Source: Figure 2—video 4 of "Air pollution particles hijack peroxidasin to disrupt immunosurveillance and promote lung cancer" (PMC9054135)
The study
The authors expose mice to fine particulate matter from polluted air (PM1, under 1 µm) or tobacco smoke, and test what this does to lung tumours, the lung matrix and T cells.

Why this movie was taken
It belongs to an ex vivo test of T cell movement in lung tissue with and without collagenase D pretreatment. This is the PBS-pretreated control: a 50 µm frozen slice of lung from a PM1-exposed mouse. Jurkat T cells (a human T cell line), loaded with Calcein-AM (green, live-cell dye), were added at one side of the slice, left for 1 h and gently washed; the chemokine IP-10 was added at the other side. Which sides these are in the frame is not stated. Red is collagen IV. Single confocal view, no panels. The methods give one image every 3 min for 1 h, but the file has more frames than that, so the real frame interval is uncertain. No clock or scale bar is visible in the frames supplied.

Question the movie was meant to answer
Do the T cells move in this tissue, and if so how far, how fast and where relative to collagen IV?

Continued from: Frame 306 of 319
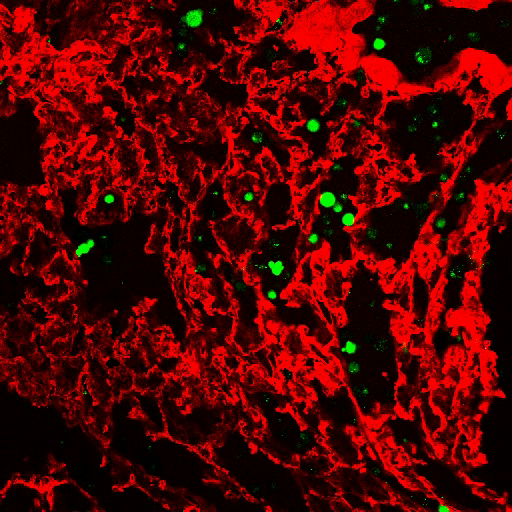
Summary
Living Jurkat T cells were placed on a frozen lung scaffold to see whether IP-10 would draw them through undigested collagen IV. Calcein shows which cells keep intact membranes. Sixteen distinct images are held over 319 frames, about 45 min at the stated 3-min interval.

Throughout, bright cells stayed round or lobed and near their starting places. The cell or clump in the left-hand airspace reshaped repeatedly (frames 48–80, 220–260), its centre creeping by about a quarter of its length. By contrast, several cells lost calcein. The large cell in the central-right airspace rounded by frame 80, shrank amid a dye haze by frame 120 (15–18 min) and was a dim ghost by frame 153, fitting membrane rupture. Two others dimmed abruptly at frame 120. From about frame 60, dimmer cells also faded together.

The collagen IV layout held. A broad patch beside the thick upper wall brightened by about half between frames 1 and 160 while the right-hand wall dimmed, so focus or tilt probably changed; slow overall fading followed.

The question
Partly answered. I see no convincing migration. After removing a slow drift of the whole slice, the typical trackable cell shifts by about a tenth of its diameter; the most displaced, a touching pair that pivots, by half to two-thirds. Assuming Jurkat cells about 10–12 µm wide and 3-min images, that is roughly 0.15 µm/min at most, probably passive, against about 3 µm/min for T cells in lung tumour stroma [PMC4600956]. Bright cells lie mainly in collagen IV-poor spaces or against their walls, and none visibly crosses dense matrix; one optical plane cannot establish infiltration. Frames 1, 80, 160, 236 and 306 show this. The cause is unresolved: timing, scale and gradient direction are uncertain, viability is poor, and unmodified Jurkat cells in one study carried almost no CXCR3 and did not migrate to CXCL10 [PMC514893].

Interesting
1. Cell death limits this assay, and is not special to this slice: the same measure finds abrupt calcein losses in the native-lung movie too, in an even larger share of cells. Rupture is fairly certain for one cell here; the shared slow fade could be leakage, bleaching or focus change. Propidium iodide, with cells on plain glass and an unilluminated slice, would separate death from matrix effects and light damage.

2. Swelling may precede rupture. Two emptied cells had enlarged their profiles by about 12% and 18% first, and a cell in the native-lung movie did likewise. The larger cell of the pivoting pair widened by about 15% up to frame 140, then stopped without emptying, while its partner shrank. Confidence is moderate, because focus changed over the same period; z-stacks with volume measurement and a membrane dye would test it.

3. Bright and dim cells share a tiny shift, about a fifth of a diameter, but the collagen IV moves with them. This is slice drift, not settling, flow or chemotaxis, and no shared direction remains once it is removed.

